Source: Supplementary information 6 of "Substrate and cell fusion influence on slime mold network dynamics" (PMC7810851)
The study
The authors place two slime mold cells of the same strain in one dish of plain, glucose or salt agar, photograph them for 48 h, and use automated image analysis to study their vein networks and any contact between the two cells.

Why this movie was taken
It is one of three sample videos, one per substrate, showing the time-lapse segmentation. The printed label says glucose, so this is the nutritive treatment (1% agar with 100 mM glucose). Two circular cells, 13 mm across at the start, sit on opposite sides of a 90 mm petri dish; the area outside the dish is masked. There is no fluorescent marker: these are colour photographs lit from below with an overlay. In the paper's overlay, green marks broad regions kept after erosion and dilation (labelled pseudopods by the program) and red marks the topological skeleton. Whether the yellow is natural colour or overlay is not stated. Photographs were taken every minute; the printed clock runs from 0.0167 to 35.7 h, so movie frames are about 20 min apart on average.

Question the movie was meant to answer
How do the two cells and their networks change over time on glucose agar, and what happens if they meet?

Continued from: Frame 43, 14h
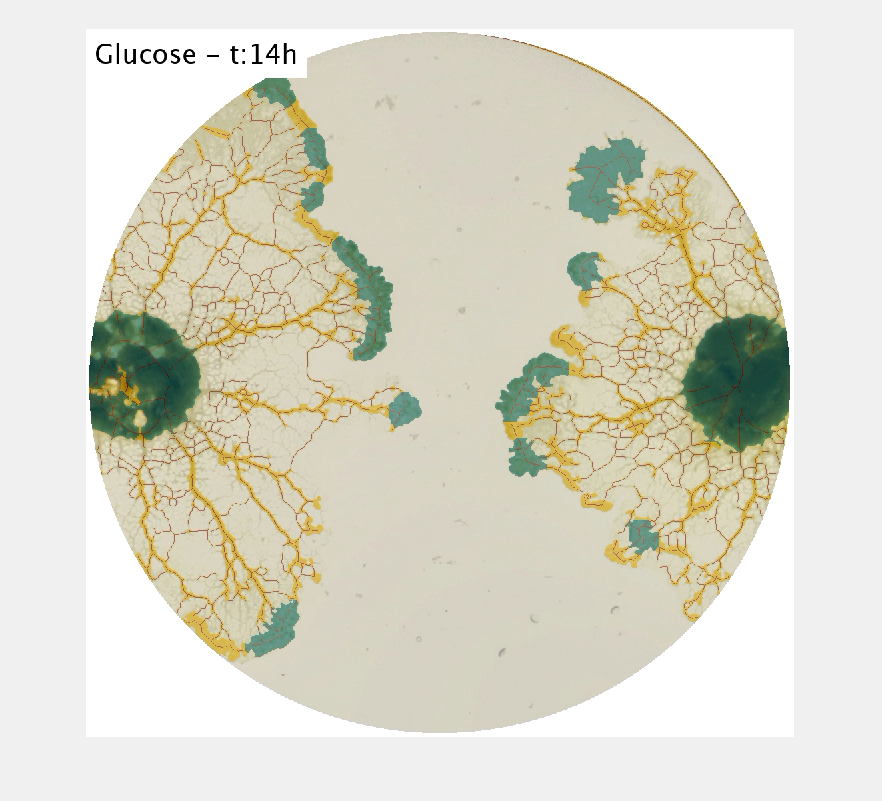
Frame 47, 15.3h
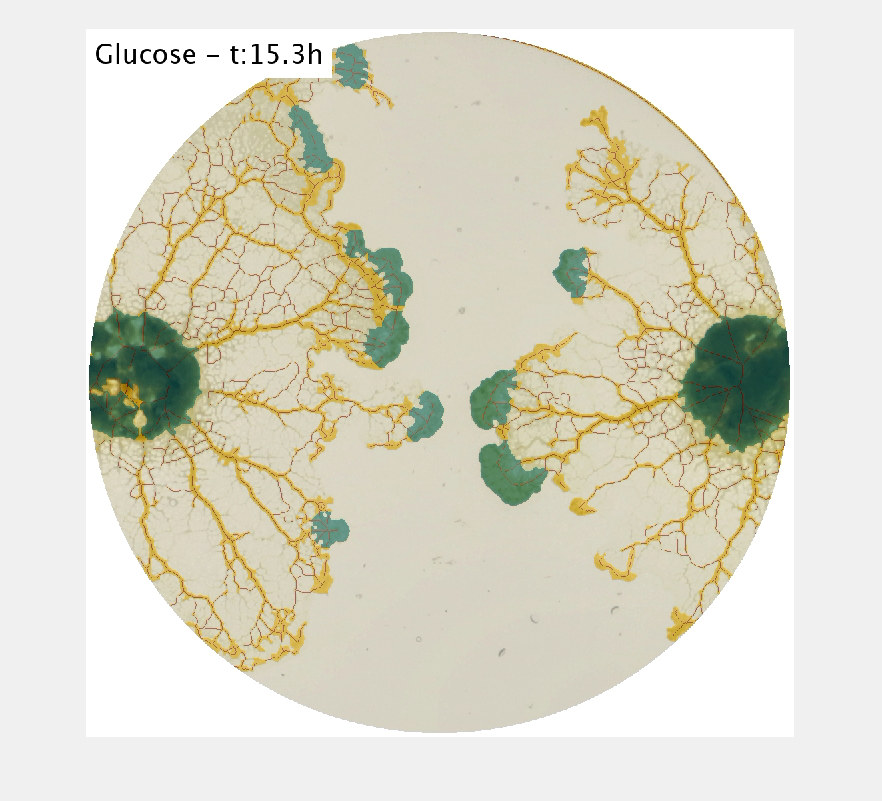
The right plasmodium moves cytoplasm out of its upper fan and back into the front facing its neighbour. This inner front drains to a patchy lattice by 14.3 h and hardly moves until 14.7 h. It then refills and, by 15.3 h, becomes two dense, smooth lobes that have gained about 3 mm, nearly all of it in the last 40 minutes. Meanwhile the upper fan hollows from behind into a crescent by 14.7 h and is left as a tree of veins. Probably its cytoplasm drained back through those channels, and rising pressure in the inner trunk reinflated the resting front.

The left cell shows the same cycle. Its upper arc fan stalls with a spiky edge, then bulges forward as rounded lobes, leaving a thick vein behind, while its lowest fan drains to strands. Its middle fan gains nearly 3 mm.

About 3.5 mm now separates the cells, without contact. The right front's late surge could reflect detection, but similar bursts occurred far from the neighbour, and its larger lobe is not the one facing the left cell.

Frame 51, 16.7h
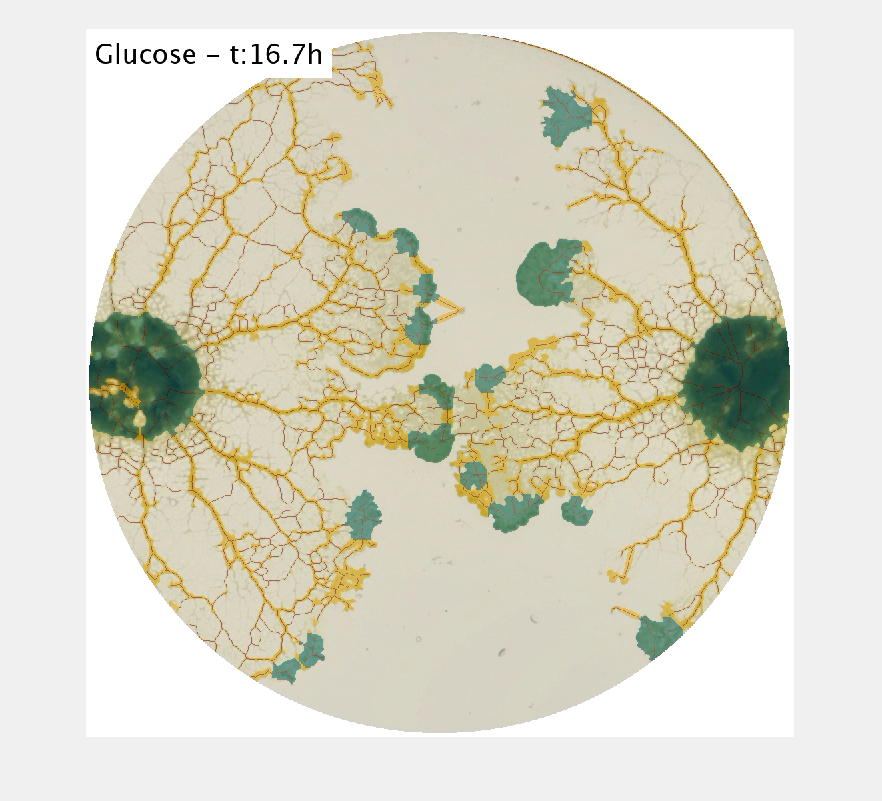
The two plasmodia make first contact and have probably begun to fuse. Their facing fronts alternate beforehand: the left cell's middle fan drains to strands by 15.7 h, while the right front gains about 2 mm, then slows. By 16.4 h the left fan has refilled and the right front has collapsed to patches and strands. By 16.7 h both sides have refilled, and a thin, pigmented sheet crossed by traced strands bridges them. The left fan is split into two dense lobes flanking the bridge, perhaps because its middle has emptied across the junction. In Physarum, compatible cells fuse membranes and then share streaming, but these stills cannot show flow across the junction.

The collapse of the right front before contact weakens the idea that its earlier surge marked attraction. Elsewhere, the right cell's upper fan, drained to a tree of veins at 15.3 h, refills at its tip from 15.7 h and is again a dense fan by 16 h, so the surviving veins could be reused. The small middle-upper fan grows by about 5 mm, nearly all after 16 h, and the left cell's lower fans fill, then shrink, so cycling continues away from the junction.

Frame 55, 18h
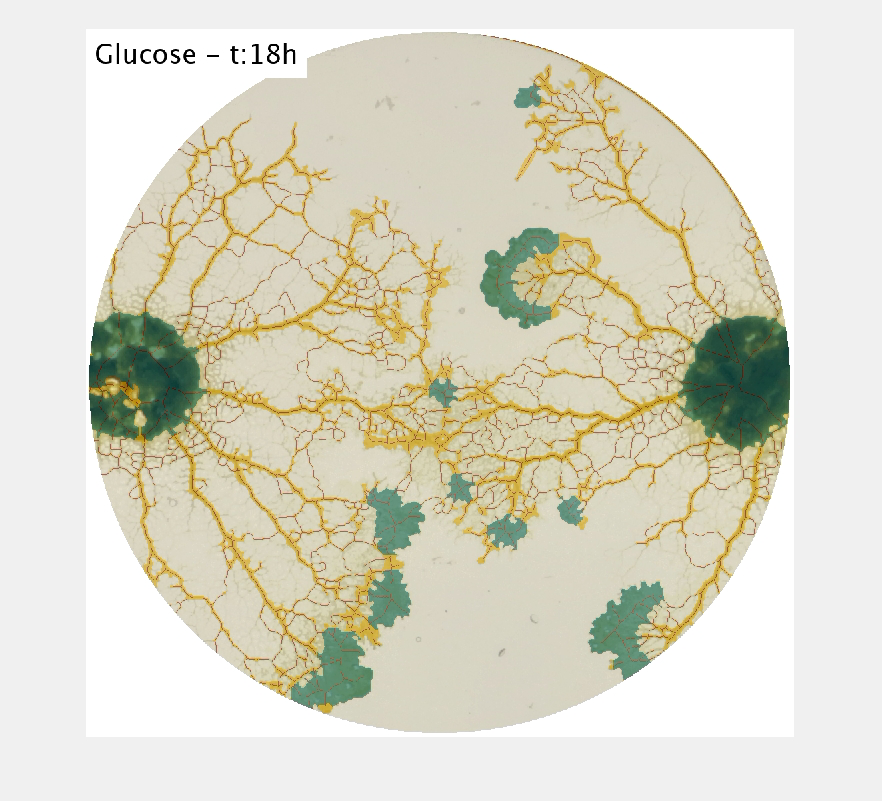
The two plasmodia now behave as one connected network, which strengthens the case that they have fused. By 17 h their facing lobes form a single dense, smooth front across the old boundary, and the left cell's upper arc has grown down to join them, adding a second connection. A shared front suggests continuous cytoplasm, though stills still cannot prove flow across it.

This front frays by 17.4 h and drains to strands by 17.7 h. What remains is vein: by 18 h a thick, nearly unbroken path runs pad to pad, probably because flow between the reservoirs widens the channels it uses most.

As the junction empties, the left cell's lower lobes merge into one dense band, gaining about 5 mm before breaking into three patches. The right cell's lower fan swells too, while its middle-upper fan stalls until 17.7 h, then refills as a crescent. The left cell's upper margin drains and its outermost veins disappear, consistent with pruning. The fill-and-drain cycle therefore continues after contact.

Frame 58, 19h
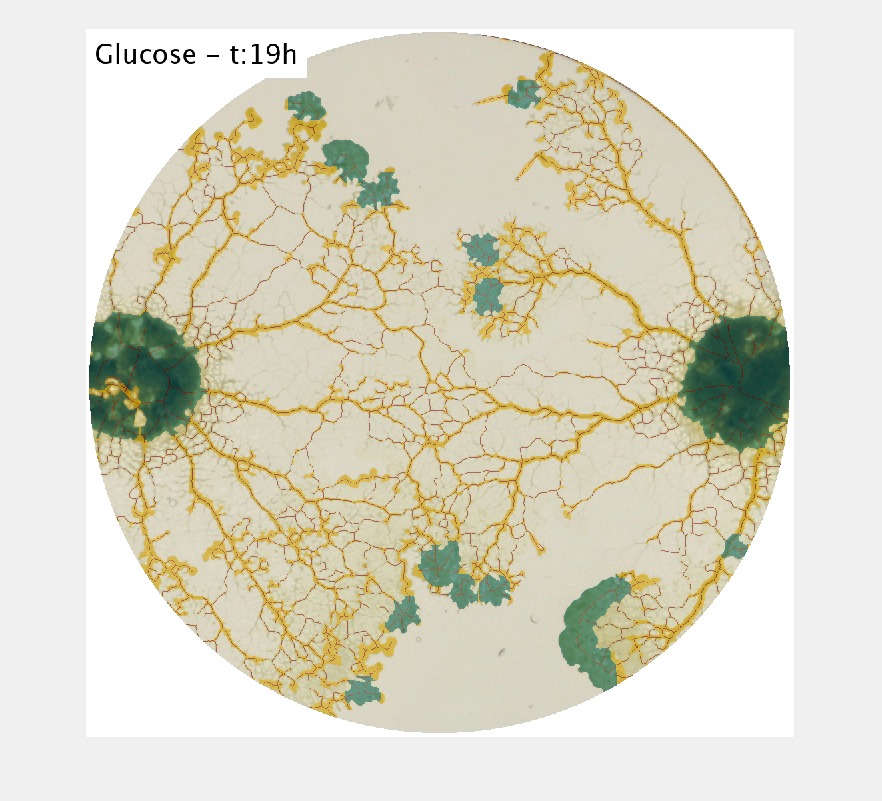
The joined plasmodia are moving cytoplasm out of the junction into a new shared front on its lower side, leaving a leaner set of veins. Small patches merge into a slanting band by 18.4 h and a dense, smooth front by 18.7 h, then fragment; the edge gains about 6 mm, slowing as it goes. Behind it the mesh thins. The pad-to-pad path persists but is narrower than at 18 h, so its widening was temporary, probably because flow was diverted into side branches.

Other sectors keep alternating. The left cell's lower lobes drain to strands by 18.7 h, then partly refill, and their network seems to link with the shared front. The right cell's lower fan collapses by 18.4 h and reinflates into a crescent about 4 mm further out, while its middle-upper fan swells, frays and drains. The left cell's upper margin regrows several tufts after 18.4 h, so it was only partly pruned. Surviving veins probably make such quick refilling possible.

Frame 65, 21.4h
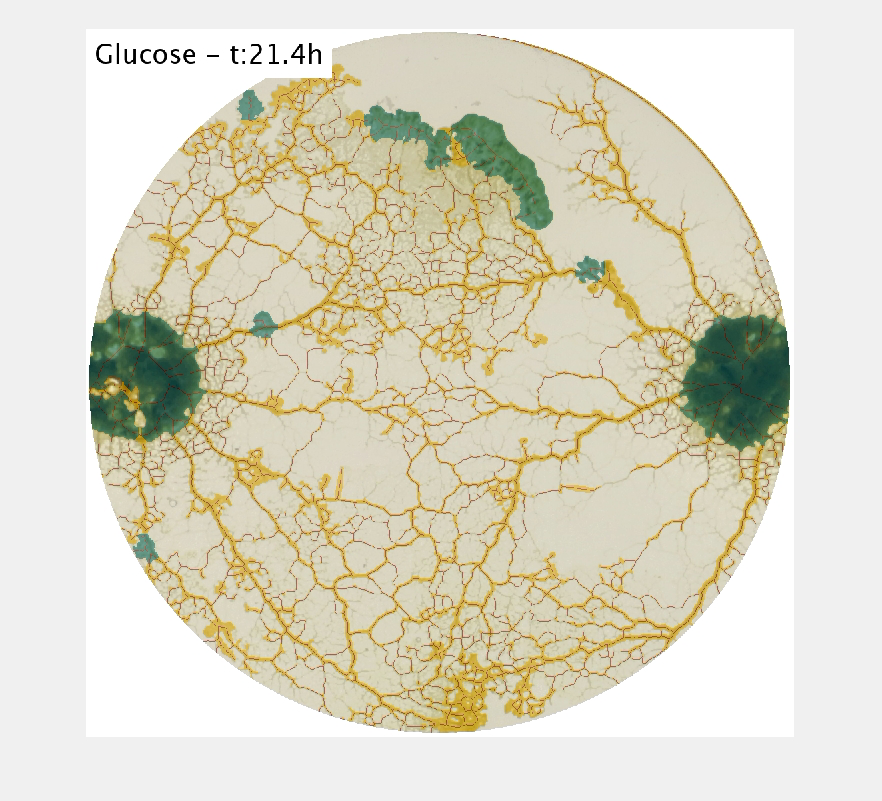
The joined plasmodia are knitting their remaining separate sectors together, so several routes now link the two pads. The right cell's middle-upper fan swells into two crescents by 19.7 h, and its strands reach the left cell's upper arc; by 20 h their trunks form a second thick pad-to-pad path. This easy joining adds support for fusion. Their shared front frays by 20.7 h, stays patchy at 21 h, then becomes a broad dense arc that gains about 4 mm in the last 20 minutes, probably because both trunks can now feed it.

Below, the earlier shared front drains, refills by 20 h and merges with the right cell's lower fan by 20.7 h, reaching the edge of the visible field by 21 h. With little free agar in view ahead, the front shrinks to a tangle of strands, and the fine mesh behind it coarsens, consistent with pruning around trunks that continue to carry flow.

The right cell's upper fan swells only as a brief tuft at 20 h. Otherwise it stays drained to a trunk with few branches, leaving faint slime tracks, as its cytoplasm probably went to better-supplied sectors.

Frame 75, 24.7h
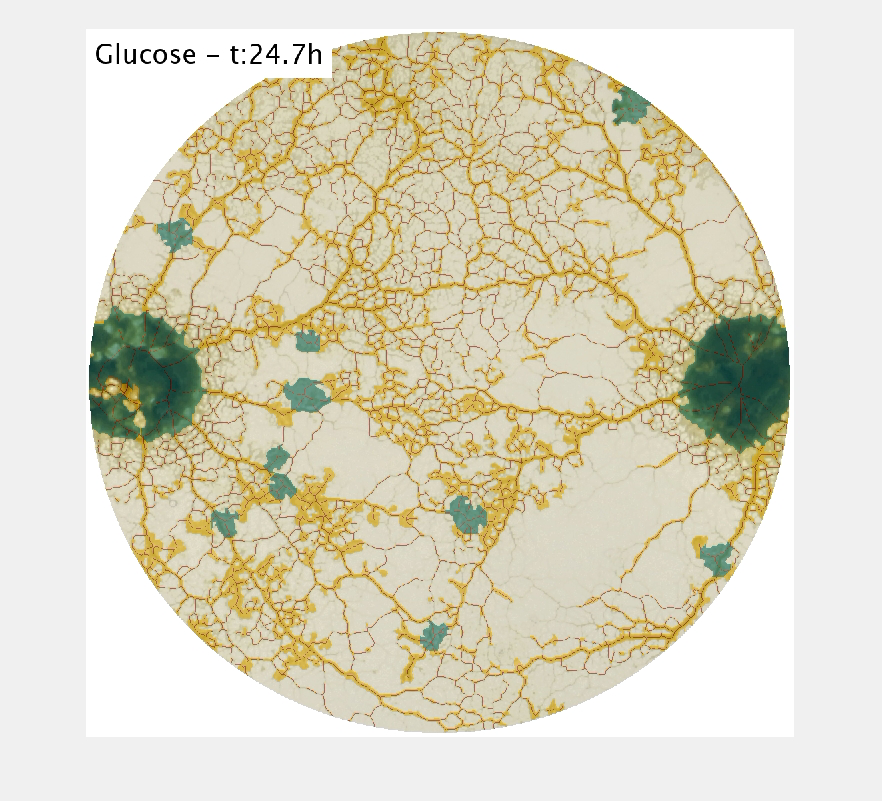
The joined plasmodia are running out of unexplored agar and switching from broad advancing fronts to reworking territory they already occupy. The upper shared front pushes about 8 mm to the edge of the visible field by 22 h, splits in two and frays by 22.4 h, then becomes a fine mesh with a few thicker trunks. No comparable front replaces it. Instead, small tufts swell along existing veins, near the right upper fan by 23 h and across the left lower and central network by 23.7 h. Probably cytoplasm released from the stalled front is pumped back through open veins and leaks out where the cortex is soft.

A dense patch also enters from the edge of the field beside the right cell's upper fan at 22.7 h, with no vein leading to it in view. It has probably crept along the unseen margin of the dish. It spreads inward as looped mesh and meets that fan's old trunk by about 23.4 h, so this sector is refilled from both sides. Meanwhile the lower right network loses many cross-links by 24.7 h, leaving faint tracks, so pruning continues there. Both pads keep their outline, and several pad-to-pad routes persist.

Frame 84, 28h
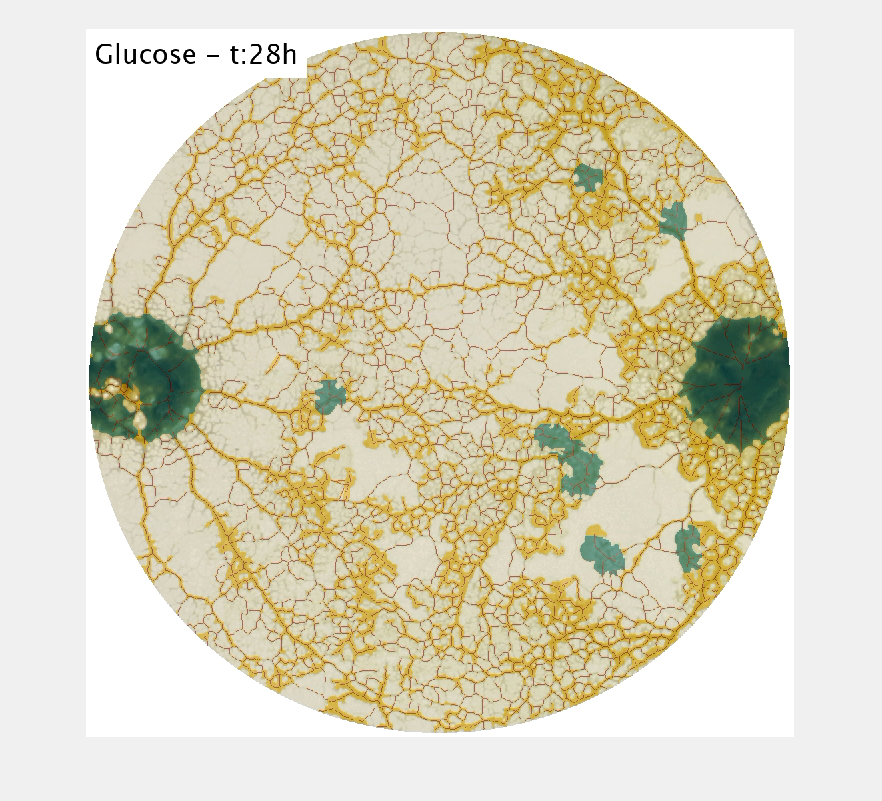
The joined plasmodia are recolonising ground they had drained, and visible cytoplasm is shifting toward the right cell's side. The lower right network, which I described as still pruning, reverses: a dense patch appears at its rim by 25.7 h, spreads along it by 26.4 h and grows about 6 mm inward by 27 h. The central mesh then closes in from the other side, while a small tuft on a lone surviving vein swells into a fan by 27 h, so that thin vein probably still carried flow.

The regrowth is mostly looped mesh rather than a broad smooth front, probably because tufts spread over old territory and join where they meet. In other experiments Physarum avoids its own slime when fresh ground is available; here little remains.

By 27.7 h thick loops surround the right pad and its upper network fills in, while the mesh near the left pad and upper centre thins to strands and faint tracks. This suggests redistribution through the shared network, though local supply from the right pad could also explain it. Pad-to-pad routes persist.

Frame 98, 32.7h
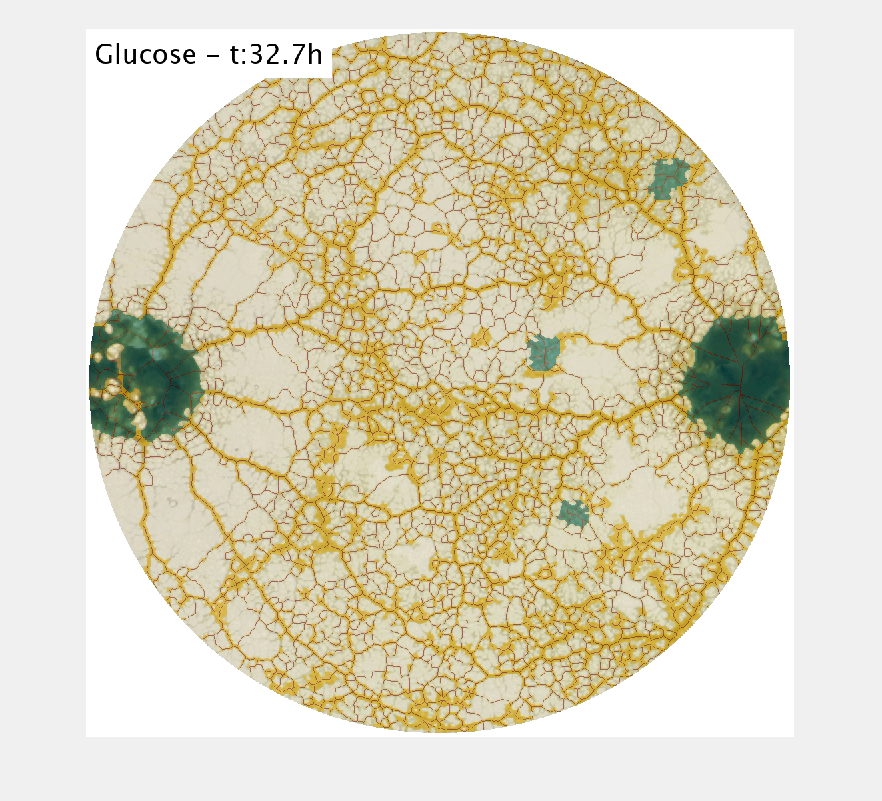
The joined plasmodia keep moving cytoplasm around a network that now fills most of the dish. The build-up around the right pad proves temporary: its thick loops thin by 29.7 h and the lower right patches disappear, while dense mesh builds in the left-central network and the drained upper centre refills. The right half as a whole does not lose cover, so this is not a simple return to the left; the traced network simply becomes more extensive on the left and toward the centre. Pressure differences along the open trunks could move cytoplasm this way, though local draining and refilling would look similar.

At 30.4 h the lower mesh is coarse and several pad-to-pad trunks look thick. Lower right tufts return by 31 h, and by 32.7 h fine mesh has refilled along the lower rim and centre. A small fan grows into the bare patch between the central trunks by 32 h, still fed by an older vein.

Near the left pad, broad drained sectors lie between a few lasting trunks. More pale gaps open inside that pad, so the material there may be thinning.

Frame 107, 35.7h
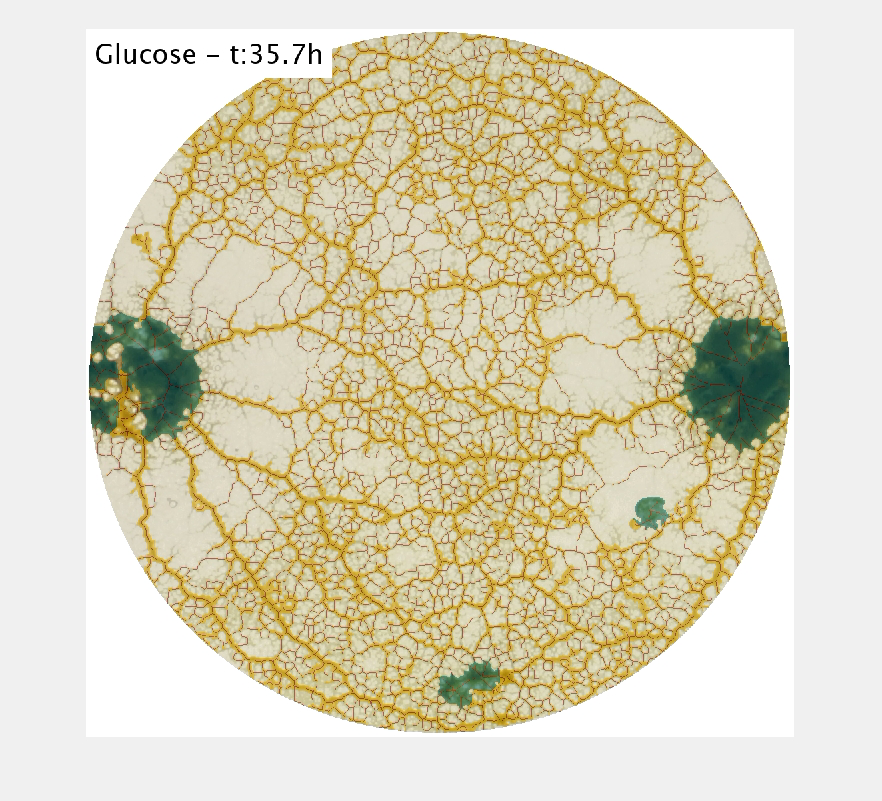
The joined plasmodia settle into a more even mesh across the central dish, reached from each pad by a few trunk veins crossing drained ground. Most scattered tufts disappear into looped strands by 35 h, probably as pressure spreads cytoplasm through many small veins. At the lower left, one dense patch gives way to another nearer the rim by 34.4 h, and these become mesh by 35 h. Patches also swell along the upper left margin from about 34 h and thin into mesh by 35.4 h.

The small fan between the central trunks enlarges at 33 h, shrinks by 33.7 h and is gone by 34.4 h, leaving a wider bare patch, so its recolonisation failed. Ground near the right pad now resembles the drained sectors near the left one.

Cytoplasm still gathers locally: a speck at the lower rim from 34.4 h swells, mostly after 34.7 h, into an unusually opaque, two-lobed mass about 8 mm long at 35.4 h. By 35.7 h its smooth edge has turned ragged and its area is about a quarter smaller, so it seems to be entering the same fill-and-drain cycle as earlier fans. A small fan enters the bare lower right patch by 35.7 h. Both pads keep their outline, with only slight further change in the left pad's gaps. Long connected routes persist, supporting fusion, though flow itself remains unseen.

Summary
Each plasmodium is one multinucleate cell. In Physarum generally, rhythmic actomyosin contractions pump cytoplasm through veins, and well-used veins thicken while idle ones are resorbed. After about 1.7 h with little change, both cells pushed out lobes, which became fans fed by branching veins by 6.7 h. From about 10 h, broad fronts broke into separate outgrowths that filled, advanced, frayed and drained in turn, probably because they shared a limited supply of cytoplasm; in related work glucose supplied energy without much gain in mass over such a run (PMC6817824). The facing fronts met at 16.7 h and formed one dense front by 17 h. As it drained, a thick pad-to-pad vein path appeared by 18 h. More connections followed at 20 h, and shared fronts reached the edge of the visible field at 21–22 h. With little free agar left in view, the joined cells remodelled occupied ground: tufts swelled on old veins, drained regions refilled, partly from the unseen dish margin, and network cover rose around the right pad at 27–28 h before spreading to the centre. By 35.7 h a looped mesh filled most of the dish, joined to both pads by a few trunks crossing drained ground. Distances treat the visible circle as 90 mm across; if the starting discs are exactly 13 mm, they are nearly a fifth smaller.

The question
The movie answers this partly. It clearly shows how the networks change: separate compact cells at 0.0167 h, radial veins at 10 h, sparse trunks with competing fans at 14 h, and a joined mesh by 35.7 h. The cells do meet, at 16.7 h, and neither visibly withdraws. Their single front at 17 h, the continuous trunks at 18–19 h and the lasting connections make fusion likely. The stills cannot prove membrane fusion or shared streaming, and the traced skeleton could link veins that merely touch. Attraction before contact is not supported. In the sample movies of the other treatments, the two networks join by about 12 h on plain agar and only at about 32 h on salt, with finer, more branched tips than the broad fans here. That ordering fits slower exploration on glucose than on plain agar and much slower on salt, but one pair per substrate cannot establish it; replicates are needed.

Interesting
1. Fans alternate over roughly 20–60 minutes, before and after contact. They may compete for shared cytoplasm, or each may follow a local cycle of cortical softening and stiffening. The alternation is clear, the cause uncertain. Measure fan areas and vein flow minute by minute, then cut one feeding vein and see whether other fans grow.

2. From about 23 h the plasmodia re-enter ground they had drained, which probably carries their slime. Physarum generally avoids the slime of its clonemates, but this depends on context, and slime left by well-fed clonemates can attract (PMC10770251). So avoidance may weaken once fresh agar runs out, slime laid on glucose may never have repelled, or surviving veins may simply leak there. The plain-agar pair also re-enters used ground. Recolonisation is clear, its trigger a guess. Offer starved and fed cells a choice between fresh and slime-coated agar, with and without old veins.

3. Both pads keep their outline for 35.7 h, and so do the pads in the plain and salt movies. The right pad hardly changes in opacity while the network fills the dish, so carried-over material, such as the oat used under discs in related work (PMC6817824), is at least as likely as a lasting reservoir. Drained ground beside the pads is different: in the last five hours traced network covers about 13–17% of it here against 29% in the centre, whereas in the plain and salt movies the ground beside the pads is about as covered as the centre or more. Local glucose depletion could explain this, with low confidence from one pair each. Map pad composition and local glucose, and track fluorescent beads.

